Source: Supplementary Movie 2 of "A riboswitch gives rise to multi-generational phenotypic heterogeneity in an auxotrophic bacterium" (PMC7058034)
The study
The authors study how Lactococcus lactis, a lactic acid bacterium that cannot make the amino acid methionine, regulates its uptake. It can import methionine through a high-affinity transporter encoded by the met operon, or through a low-affinity transporter, BcaP.

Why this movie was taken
It is part of the basic description of met operon expression in single cells at different methionine concentrations. The strain is L. lactis Pmet-gfp, otherwise wild type (MG1363), with the met promoter driving GFP from a chromosomal site. Green reports met promoter activity; the grey image is phase contrast, and the two are overlaid in one panel. Cells were taken from exponential cultures in chemically defined medium, washed, and spotted on a thin agarose layer of the same medium with low methionine (0.025 mM; standard medium has 0.27 mM), at 30 °C. By the methods, images were taken every 10 min for 20 h, which fits the 121 frames. No clock or scale bar is visible in the frames supplied.

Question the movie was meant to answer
At low methionine, how strongly do individual cells express the met operon, and how does expression behave across cells and their descendants as they grow and divide?

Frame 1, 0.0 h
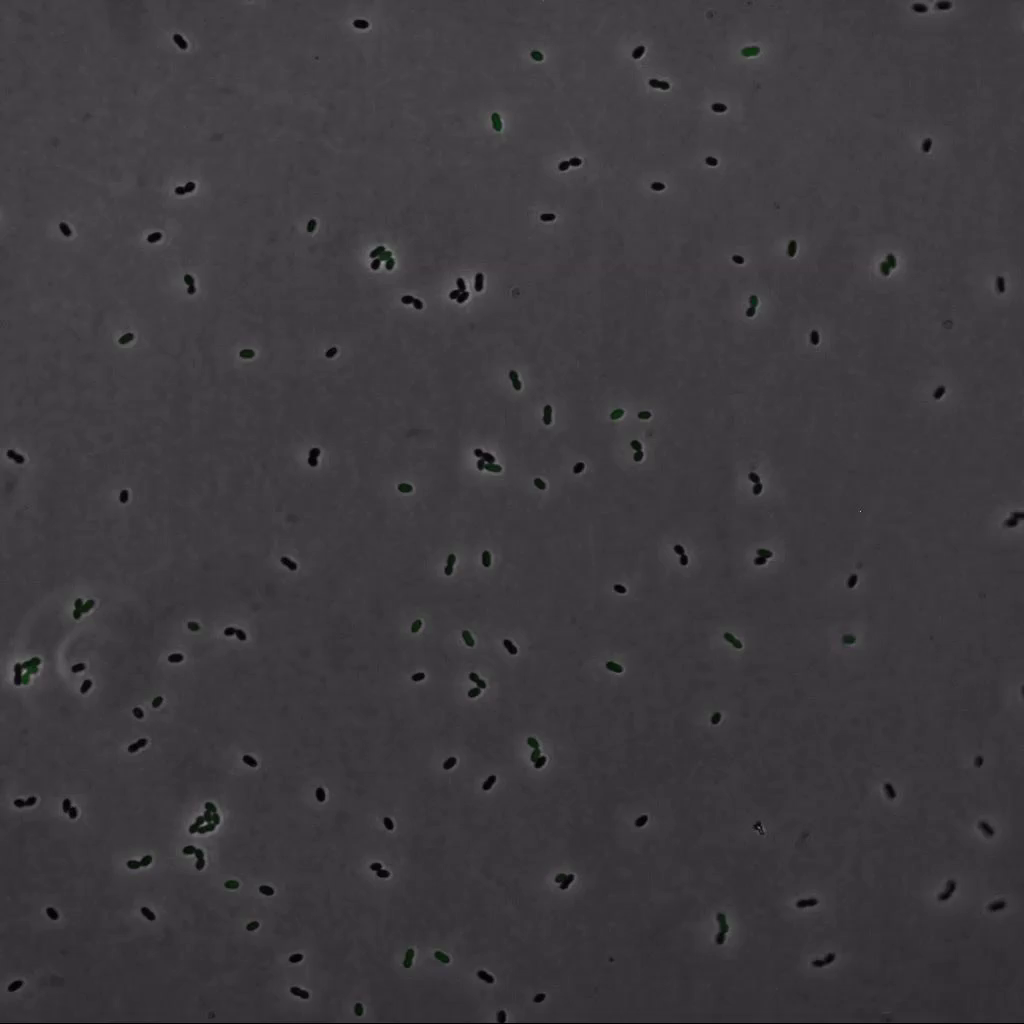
Lactococcus lactis grows as ovoid cocci that divide across their short axis and often stay attached as pairs or short chains. These cells cannot make methionine, so protein synthesis depends on importing it, either through the high-affinity transporter encoded by the met operon or through low-affinity BcaP. In many related bacteria, met genes are switched on when methionine runs short, often by a T-box riboswitch that senses uncharged tRNA-Met; this movie cannot show that mechanism. Here the met promoter drives GFP, so the signal reports promoter activity rather than transport itself. GFP is usually stable and is lost mainly by dilution at division, so it also carries a record of past expression. The experiment asks whether scarce methionine makes every cell switch on met, or only some, and whether descendants keep their founder's state.

The founders have just been spotted, mostly as singles and pairs with a few small clusters, and many pairs are constricted at mid-cell, as expected for cells taken from exponential growth. They already differ: most have little visible GFP, while a minority carry weak to moderate signal. Some touching cells differ too, so a shared local environment does not explain everything. Because GFP needs time to accumulate and mature, these differences probably arose in the preculture rather than on the agarose.

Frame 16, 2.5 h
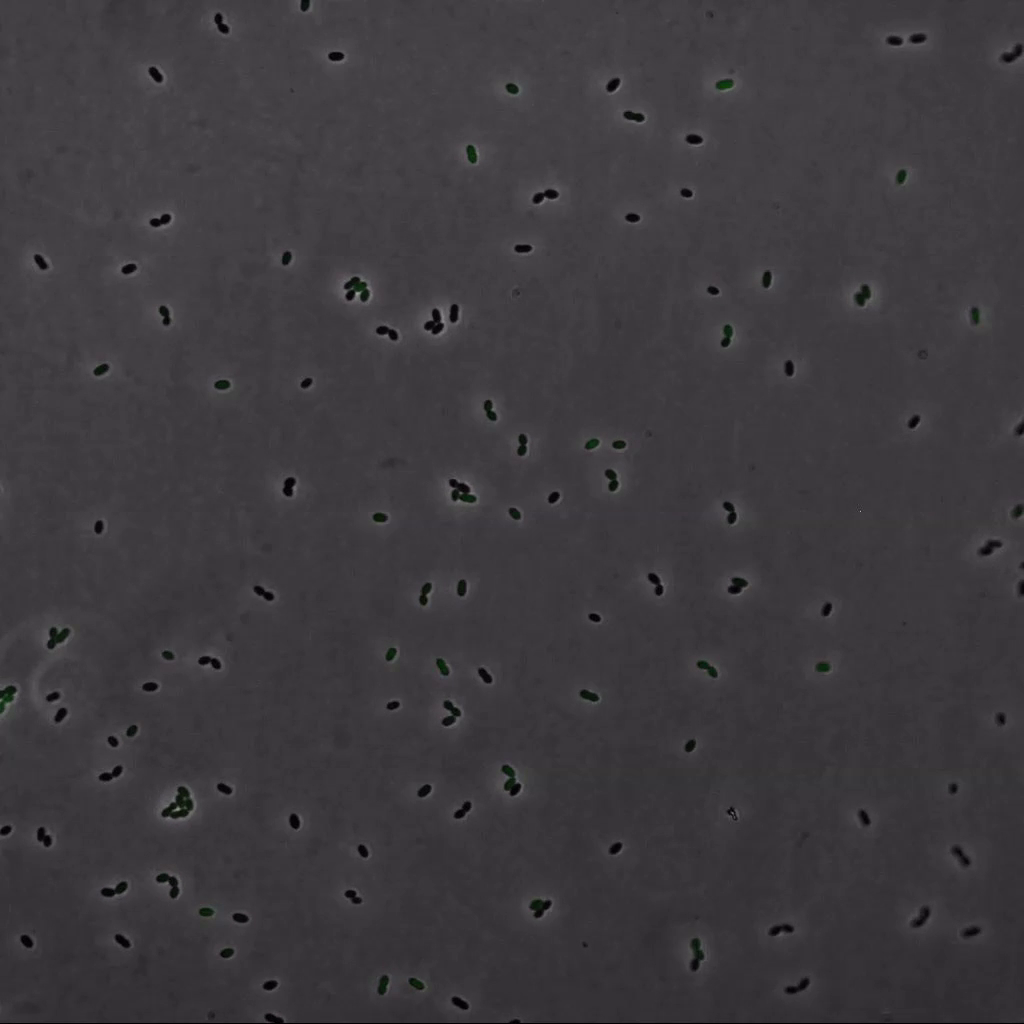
The cells are in a lag: almost every founder is still a single or pair of about its original size after 2.5 h, and total cell area has risen by only about 6%, although exponentially growing *L. lactis* would be expected to have divided by now. Methionine shortage need not be the cause, because cells plated with 1 mM methionine in the companion recording also barely grow over their first 2 to 3 h; washing and transfer to agarose probably hold both back. A few constricted cells have deepened their septa into clear pairs, so they are finishing divisions already under way with little net growth.

Without growth, GFP is hardly diluted, and most founders keep their rank. Several already positive cells brighten over the first half hour. Two isolated, initially dark cells near the margin gain clear signal within the first 20 to 40 min and keep it. That is fast for new transcription, translation and GFP maturation, so protein made before plating may be maturing; both cells also become paler in phase, so damage or a focus change cannot be excluded. Nearby cells stay dark, so cells differ despite the shared medium, but this change alone does not show that met was activated after plating.

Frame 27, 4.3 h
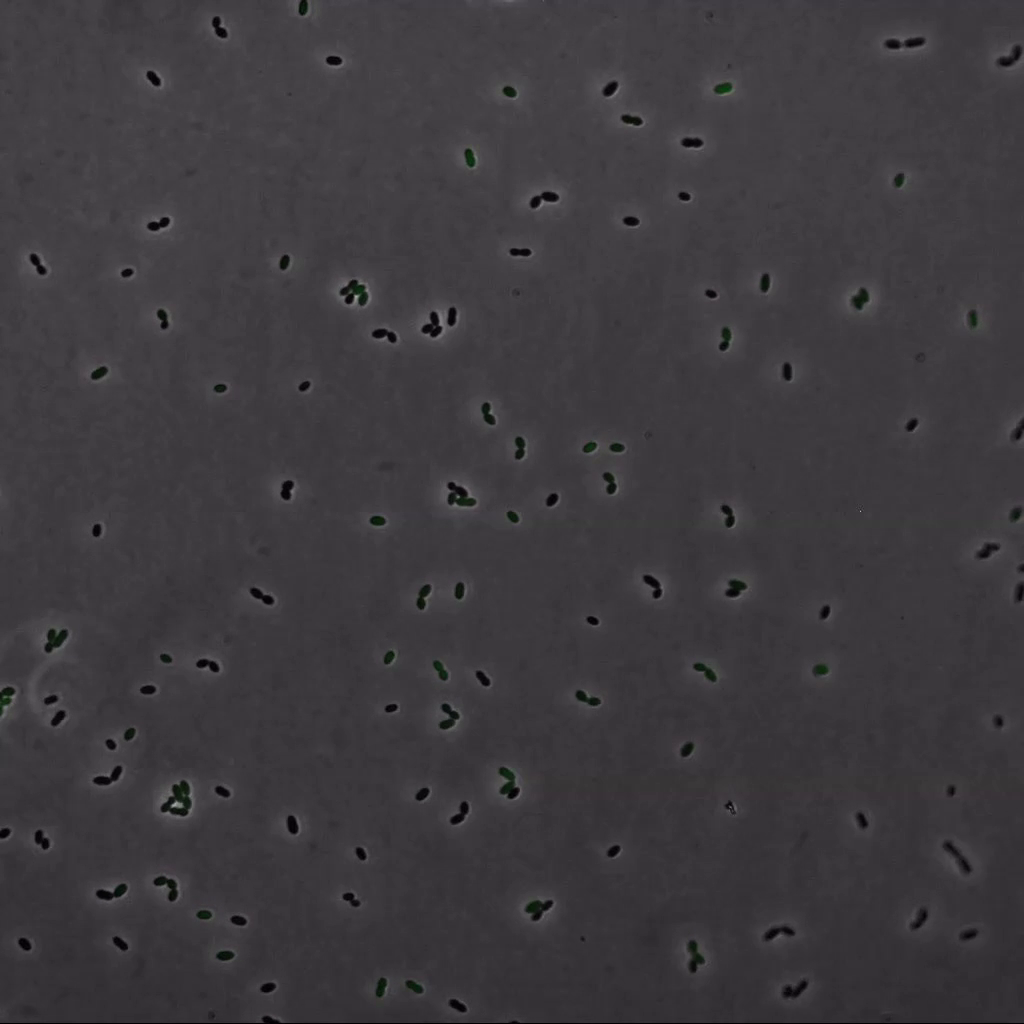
The lag is beginning to break, but cell by cell. Most founders remain close to their previous size, while a minority have resumed growth: one dark cell near the margin has become a distinctly longer rod-like pair, members of a few other pairs have lengthened, and some undivided cells have developed a clear waist as they build a septum. No founder has yet produced a microcolony.

Visible GFP does not predict which cells restart first. Several of the growing cells are dark, so they may be living on met expression too weak to see here, on transporter made in the preculture, or on internal reserves. BcaP alone is a less likely supply: in bulk culture a strain without the met transporter grows in proportion to methionine only at about 0.5 to 5 mM, far above the 0.025 mM here (PMC7375092). The marginal cells are also poorly focused, which could hide faint GFP.

Met activity is still diverging, gradually rather than abruptly. A few faint cells, including members of a small cluster beside unlike partners, now carry somewhat more signal, and one of them has also enlarged. Most bright founders keep their GFP, as expected for a stable protein with little growth to dilute it, so their signal need not mean continuing transcription.

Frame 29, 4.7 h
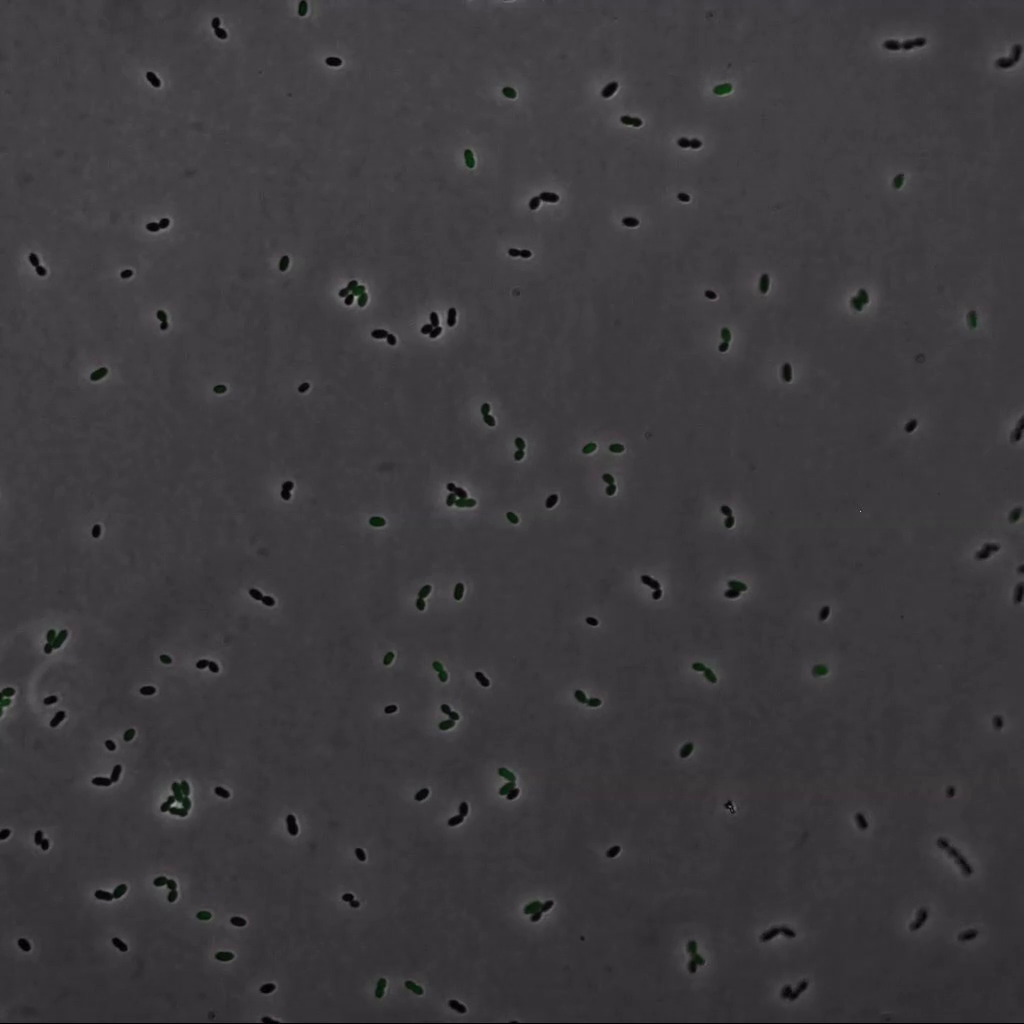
Growth continues in only a few founders, and there it has moved from elongation into division. The long dark cell near the margin has lengthened further over these 20 minutes and now shows several constrictions, so it is becoming a short chain. Its daughters stay attached, probably because septation is running ahead of the wall hydrolysis that separates them. In another dark marginal pair, one member has pinched at its middle, giving a three-unit chain, and an isolated dark cell in the lower part of the population shows a clearer waist. Most other founders keep their size, so lag times differ widely between cells.

The met reporter shows no clear new activation: bright and dark cells largely keep their rank, including unlike partners in the same pair. Twenty minutes is short for GFP to accumulate and mature, so this does not rule out recent promoter activation. The most advanced growers still lack obvious GFP, though their poor focus could hide a weak signal.

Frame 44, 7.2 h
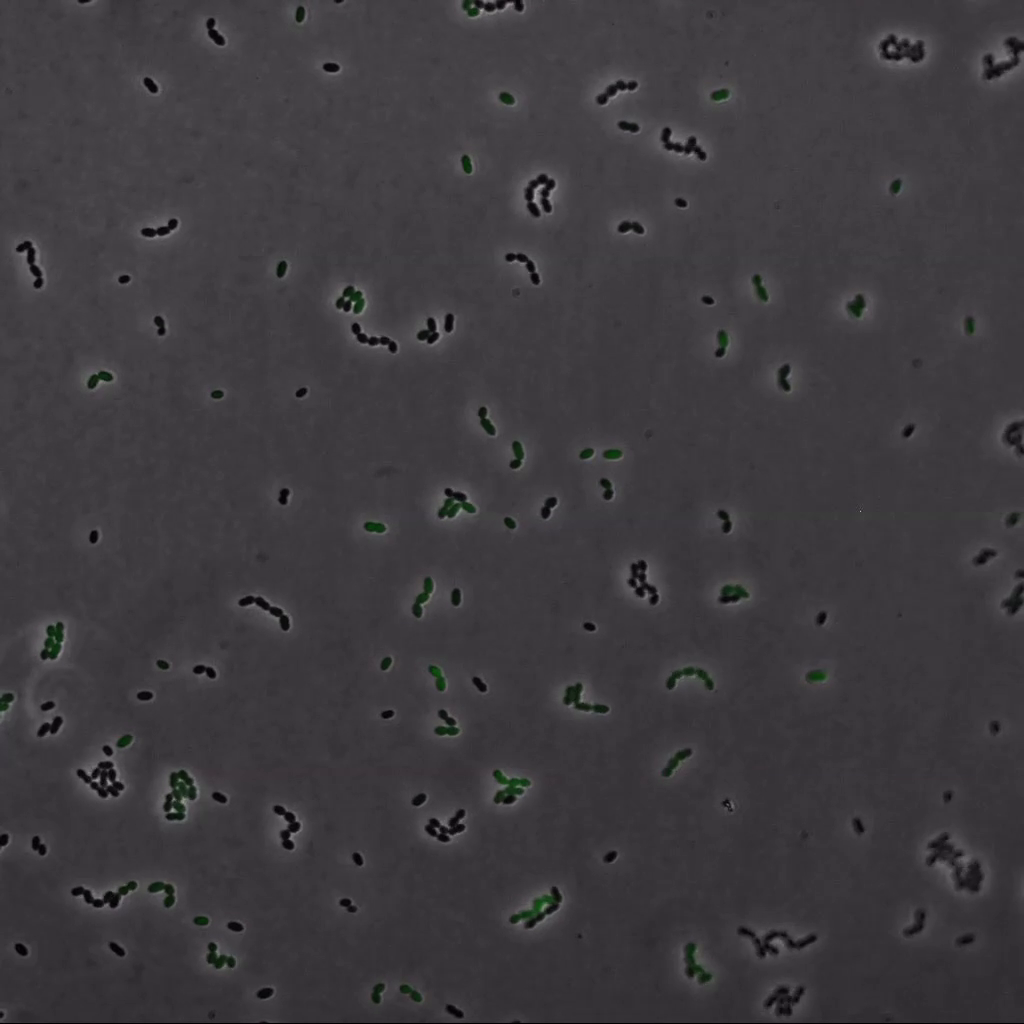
Growth has now spread to many founders, and met-low and met-high cells are giving rise to separate lineages. Several well-focused dark pairs have become chains or folded clusters of about four to ten cells with no obvious GFP, so poor focus alone no longer explains dark growth. They probably obtain methionine through a little high-affinity transporter, either expressed too weakly to see here or inherited from the preculture. BcaP may contribute, but cells that have only BcaP need roughly 0.5 mM methionine or more in bulk culture (PMC7375092), twenty times the concentration here.

GFP-positive founders are dividing too. Several descendants are as bright as their founder or brighter, although growth should dilute GFP. Their met promoter must therefore have produced new protein after plating, with some delayed maturation possibly contributing. In one mixed pair near the lower margin, the dark partner's descendants stay dark while the other side stays GFP-positive, along one continuous chain. The expression state thus persists over the first few divisions despite shared surroundings.

Many bright and dark founders remain arrested, so visible met expression is neither required nor sufficient for regrowth.

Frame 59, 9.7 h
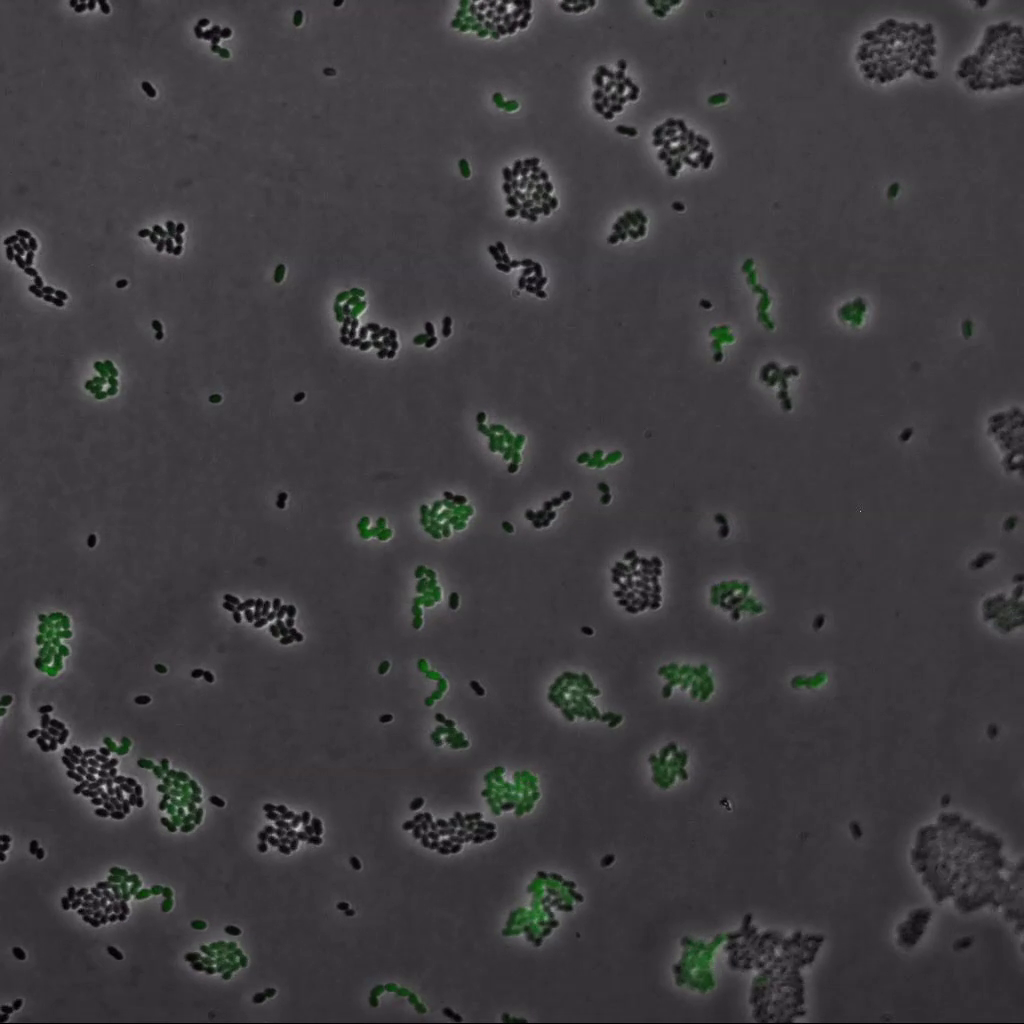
The restarted lineages are now in sustained growth, and their met state is inherited through further divisions. Met-low colonies expand at about 0.6 doublings per hour and met-high colonies at about 0.5, so visible met expression gives growing cells no advantage and may cost a little. It does go with restarting: by about 9 h roughly a third of GFP-positive founders are still arrested, against about 60% of dark ones, although cluster size could contribute to that difference. Chains buckle and fold into flat microcolonies as divisions continue within the confined layer.

Met-high descendants stay bright and sometimes brighten despite dilution, which requires continuing GFP synthesis. Where dark and bright lineages touch, including two colonies that have grown into contact, the boundary stays sharp; neighbours do not visibly impose their state. A self-sustaining regulatory state could explain this, but the reporter does not reveal its mechanism.

Inheritance is not absolute. In one small, previously dark chain near the upper margin, the end cell becomes GFP-positive at about 8.2 h and its daughters stay positive while the rest of the chain stays dark, a late activation. A second patch of GFP appears at about 9.5 h within poorly focused dark cells near the lower margin. One arrested dark founder near the upper margin abruptly pales and shrinks at about 8.2 h, so it has probably lysed; some arrest ends in death.

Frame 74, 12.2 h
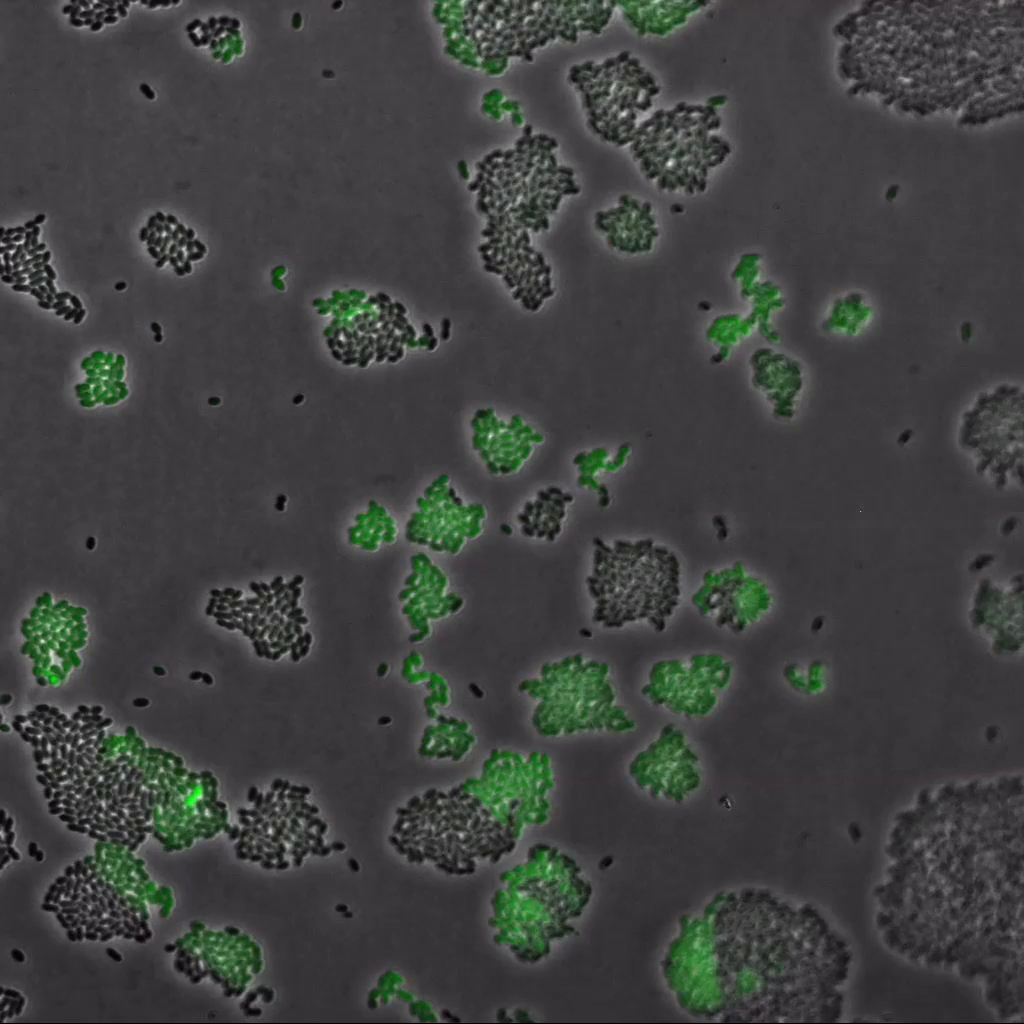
Growth slows sharply and met-high lineages become brighter. Colonies slightly more than double in area, expanding at about 0.55 doublings per hour until about 11.3 h and at less than half that rate by the end. Dark and bright, small and large colonies slow together, which suggests a shared limit. Methionine depletion is an obvious candidate, but colonies given 1 mM methionine in the companion recording stop at a similar time and coverage, so acid, energy or another nutrient is more likely to set it.

Brightening begins as growth slows, at about 11.5 h. Met-high colonies gain about 60% in signal, and previously dark colonies, including isolated ones, pick up a first faint haze across many cells. Reduced dilution lets stable GFP accumulate where synthesis or maturation continues, and falling methionine may also raise promoter activity. Isolated, arrested GFP-positive cells do not brighten, arguing against a simple gain change. The most intense spot is probably made of stacked or upright cells rather than exceptional expressors.

Met state remains clonal: merged colonies keep bright and dark sectors despite direct contact. The late-activated cell near the upper margin now has a small GFP-positive group around it, and the GFP patch near the lower margin has also enlarged within its dark colony, consistent with inheritance of the new state.

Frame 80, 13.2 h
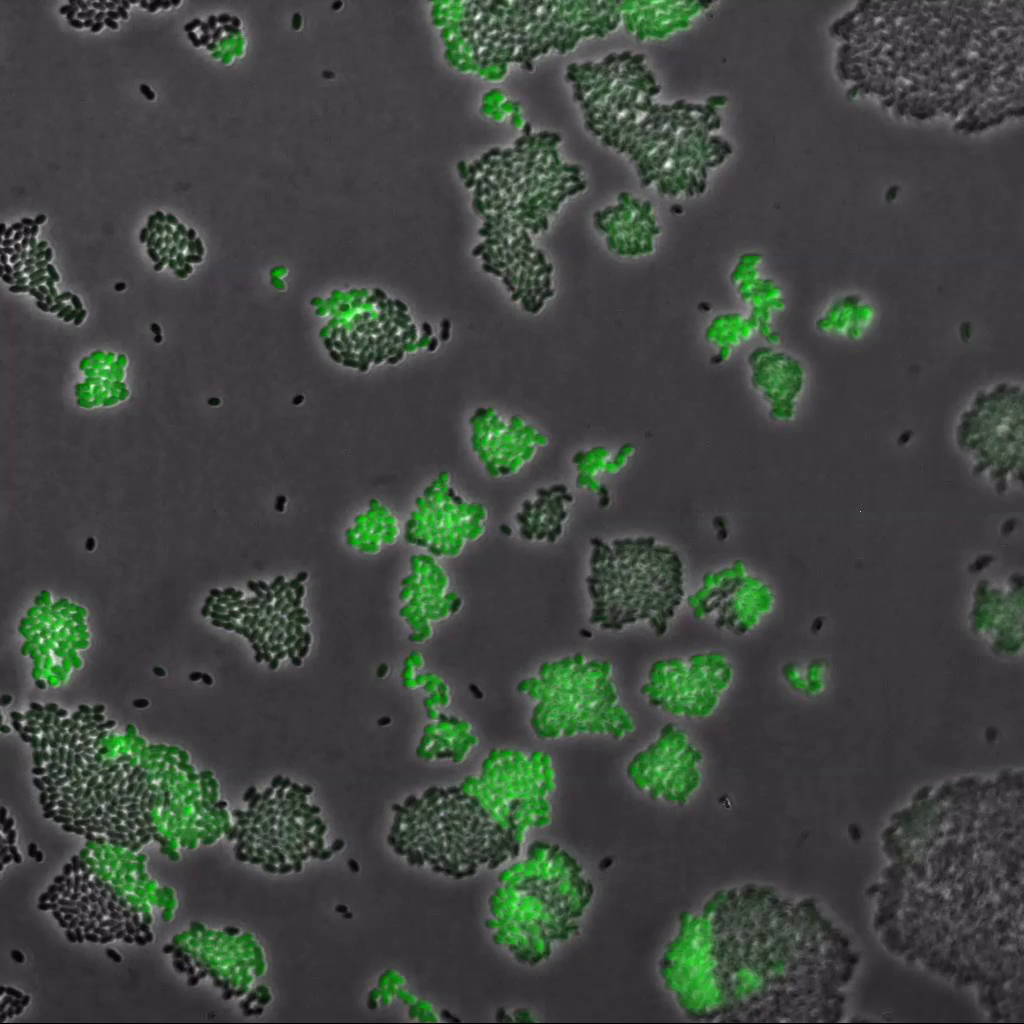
Met-low lineages are building up GFP together, while growth is slow and still falling. Over the hour, most previously dark colonies strengthen from a faint haze to a diffuse, graded signal across many cells, roughly two- to threefold, including colonies isolated from bright neighbours, so stray light alone does not explain it. Falling methionine has probably relieved repression broadly, although already made GFP maturing without dilution could contribute. Colonies gain only about 10% in area, so reduced dilution helps but cannot produce new GFP by itself.

Met-high descendants brighten about 1.7-fold in the same hour and remain several times brighter, so the two states stay distinct and clonal sectors stay sharp. The response is uneven: one dark sector near the lower left and much of the largest marginal colonies stay close to dark. Isolated arrested cells do not brighten, consistent with GFP synthesis needing metabolically active cells.

Two touching dark colonies in the upper part close the cleft between them and fuse, showing slight residual expansion. The most intense spot, in a met-high colony that has merged with a dark one, vanishes within ten minutes, too fast for dilution of a stable protein, supporting rearrangement of stacked or upright cells, or loss of those cells.

